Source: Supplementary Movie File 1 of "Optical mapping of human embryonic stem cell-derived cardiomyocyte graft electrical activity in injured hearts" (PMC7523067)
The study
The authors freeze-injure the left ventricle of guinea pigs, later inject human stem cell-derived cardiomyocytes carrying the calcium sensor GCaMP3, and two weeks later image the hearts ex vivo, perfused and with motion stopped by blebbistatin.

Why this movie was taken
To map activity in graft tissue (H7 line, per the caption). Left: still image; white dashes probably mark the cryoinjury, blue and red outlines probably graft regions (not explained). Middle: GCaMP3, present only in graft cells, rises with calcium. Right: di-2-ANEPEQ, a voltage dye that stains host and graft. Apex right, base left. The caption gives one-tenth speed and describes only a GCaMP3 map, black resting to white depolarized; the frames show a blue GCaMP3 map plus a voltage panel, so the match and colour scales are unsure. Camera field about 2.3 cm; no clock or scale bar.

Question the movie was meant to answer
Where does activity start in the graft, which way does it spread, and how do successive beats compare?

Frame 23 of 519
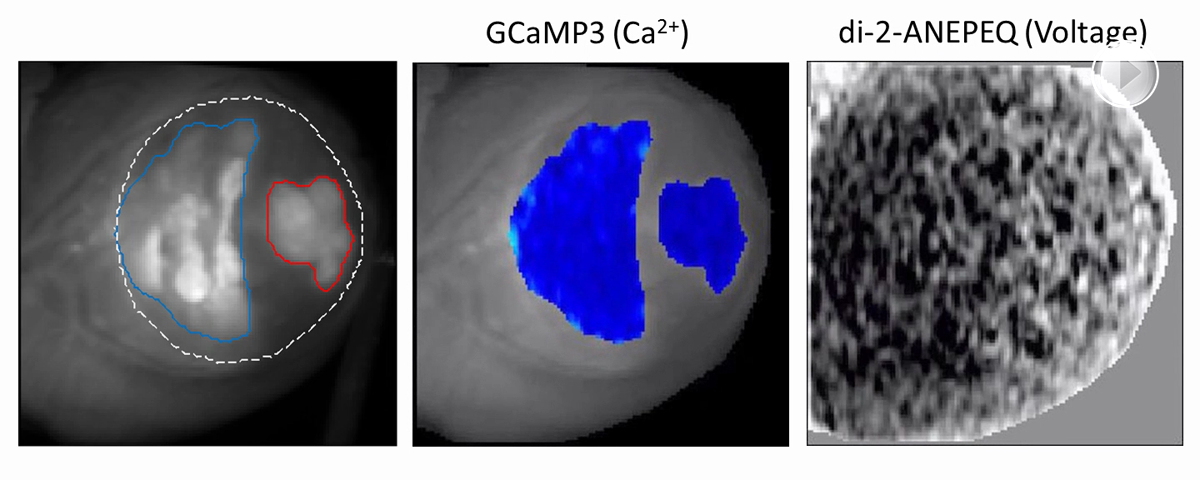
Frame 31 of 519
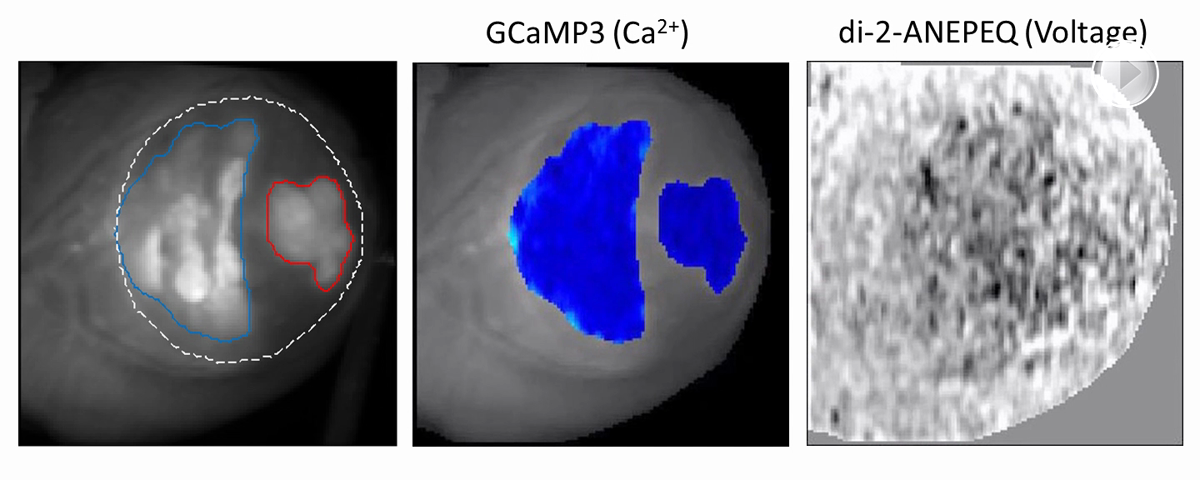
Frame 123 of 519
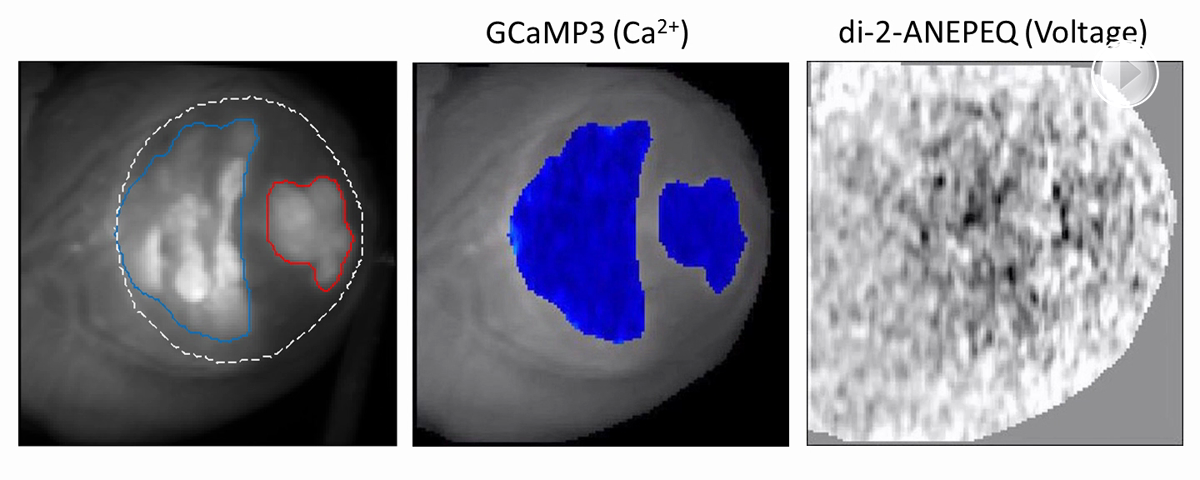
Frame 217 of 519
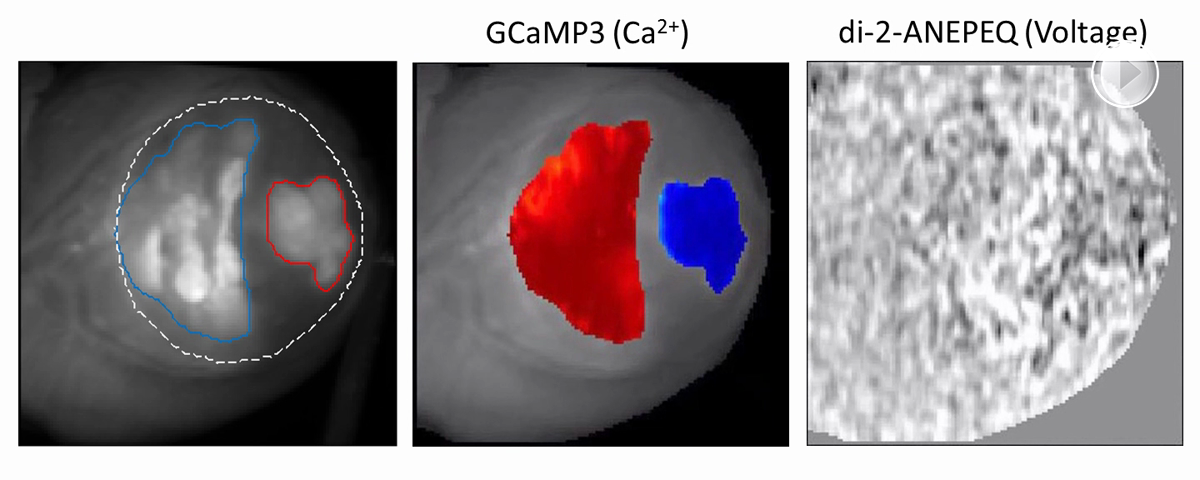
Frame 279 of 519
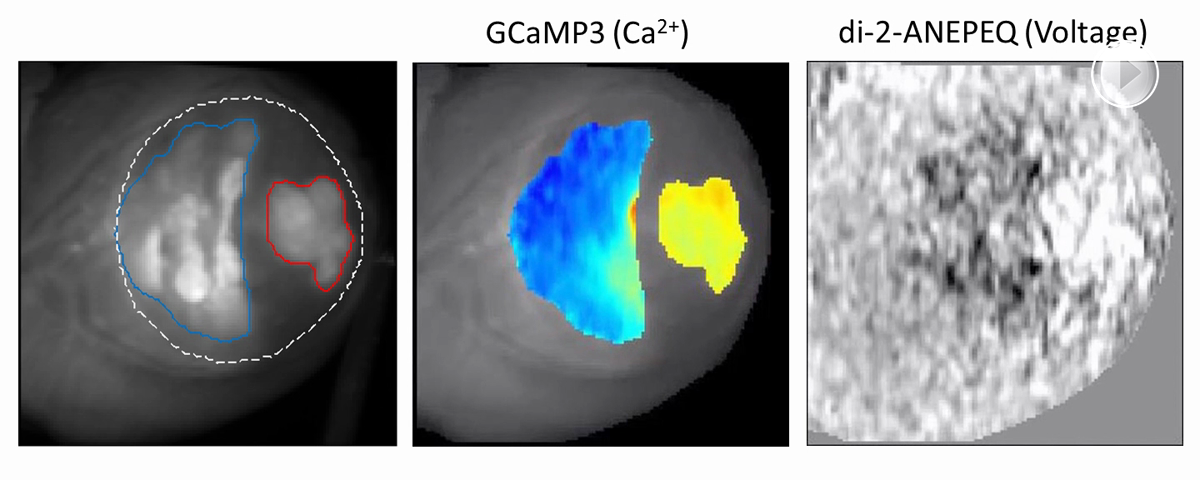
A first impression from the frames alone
Both grafts fire at the same point in the host cycle, three host cycles apart. Seen: each graft depolarizes once, in the interval after host repolarization and before the next host upstroke. The two upstrokes are about 91 frames apart and the host period is about 30.4 frames, so the delay is very close to a whole number of cycles. Neither graft follows the host one-to-one. Inference: two unrelated pacemakers would match in host phase only by chance. The match could also reflect weak electrotonic modulation by host repolarization, a rare and heavily delayed host-to-graft capture through scar, or slow inter-graft signalling gated by the host. With two events, chance is a live explanation.

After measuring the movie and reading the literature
Matching graft timing is probably a coincidence
In this movie two patches of transplanted heart muscle each fire once, at the same moment of the host heartbeat and three beats apart, but in the paper's longer traces of what looks like the same heart the match holds for only one of two such pairs, so chance agreement between unlinked pacemakers is the best, though unproven, explanation.

What cannot be tested comes first: no long recording, change of pacing rate or stopped host is available, so whether the host influences these grafts is inferred from a handful of firings in one heart.

Two islands of human heart muscle lie in the frozen scar of a guinea pig heart that is paced about four times a second. The first reader noticed that each island fires once, at the same moment of the host beat. That is confirmed, 2 of 2 firings. With repeated frames removed and the host signal subtracted, the upstrokes fall at frames 141.7 and 232.8, host phases 0.719 and 0.714, 3.00 host periods apart. Early calcium agrees (0.617, 0.620); the lowest voltage threshold does not (0.658, 0.549), being close to noise. Two firings make one coincidence, and a match within two frames has about a 13% chance.

The paper offers a better, though coarse, test. Fig. 2 shows graft and scar outlines matching the movie, with five firings during dye, which I read by eye to 0.1-0.2 of a cycle. Four of five lie at phase 0.83-0.92. The large graft is steady, 3 of 3, every 17 host beats. The small graft is not: its first firing is at 0.91, its second at 0.34, and its delay after the large graft is 3.08, then 3.43 cycles. So 1 of 2 pairs shows the match, and that pair is probably the movie's own. The voltage trace supports the shift, though this last firing is cut off by the end of the record. The small graft also stays silent after 1 of 3 large-graft firings, against one triggering the other.

Outside dye, 4 of 6 intervals are clearly not whole host cycles (5.71, 7.29, 8.29, 15.43) and 2 are close (5.07, 7.14). The five during-dye phases do not cluster significantly (p 0.17), nor do all fifteen (p 0.62), but such small numbers could miss a weak effect. In another heart called uncoupled, graft timing drifts over three host beats. The one other movie shows a coupled graft and cannot test the idea.

The claim that both grafts fire at a set host phase is therefore not supported. The best reading, about 75%, is the authors' own: grafts uncoupled from host and each other. Weak gating of the large graft remains possible. It would be a further case of a known idea: intermittent entrainment of implanted human tissue (PMC12477673) and phase resetting of human stem-cell cardiomyocytes (PMC12900431). Recordings at two pacing rates would decide it.

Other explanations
1. Weak host modulation of one or both pacemakers (electrotonic or field effect), without strict locking: about 15%. For: 4 of 5 during-dye firings in one phase band, G1 3 of 3; both movie firings in host diastole; intermittent entrainment and a field-effect model reported in PMC12477673. Against: G2's shift, 4 of 6 clearly non-integer intervals outside dye, and expected fragility of ratios such as 17:1 (inference). No pacing-rate test exists here.
2. Very delayed host capture through scar: about 2%. No stable ratio for G2; its phase varies.
3. G1 triggers G2: about 4%. For: G2 follows G1 by 3.1 and 3.4 cycles in 2 of 3 G1 firings; in the movie the small-graft voltage trace sits about 20 grey levels up during G1's action potential, which may be scattered light or a real subthreshold effect, untested. Against: G2 silent after 1 of 3 G1 firings; pre-dye lags vary.
4. Artefact (host shine-through, repeated frames, filtering): about 4%. Host template subtracted, repeats removed, and early calcium agrees; the authors' temporal filtering cannot be undone.
Other hearts, by eye: Fig. 1d about 2.7 stimuli per transient. Fig. S4: lag from the R wave about 100, 81, 54 ms over three host beats, i.e. drift, though the ratio is close to 3 graft beats per host beat and three beats are too few to exclude loose modulation.

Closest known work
Nearest: PMC12477673 (opened, passages): engineered human heart tissues implanted in ex vivo rabbit hearts; intermittent entrainment such as 2:1 with near-constant delay, Rayleigh test, drifting delay otherwise, no gap-junction evidence, field effect modelled. Same: human graft timing against host phase. Differs: acute implants, many beats, low ratios, one graft. What would be left as new is only gating of a two-week graft in scar at about 17:1, which is not established here.
PMC12900431 (opened, passages): phase response curves and N:M entrainment of hiPSC-cardiomyocyte spheroids, modulated parasystole proposed for engraftment arrhythmia. Same concept; no in-heart graft recording.
PMC7523067 (source, opened): reports these grafts as uncoupled.
PMC11358004, PMC6524945, PMC11263024: search listing only, not opened; graft arrhythmia in large animals.

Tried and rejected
Rejected: repeated frames making the match (removed); host shine-through (template subtraction, early calcium check); fixed G1-to-G2 triggering (silent after 1 of 3 G1 firings; gap 3.08 then 3.43). An early coarse reading of Fig. 2d suggested 5 of 5 firings shared a phase and G2 ran at half G1's rate; closer zooms put the last G2 firing about 0.3-0.4 cycle later, so 4 of 5. Limits: Fig. 2 read by eye; its red and green traces have different time scales, so calcium was compared with the stimulus trace; the middle G1 onset comes from a coarser zoom anchored to the first; 39 stimulus intervals were inferred from spacing; host 1:1 capture outside dye is assumed; identity of movie pair and figure pair is inferred.

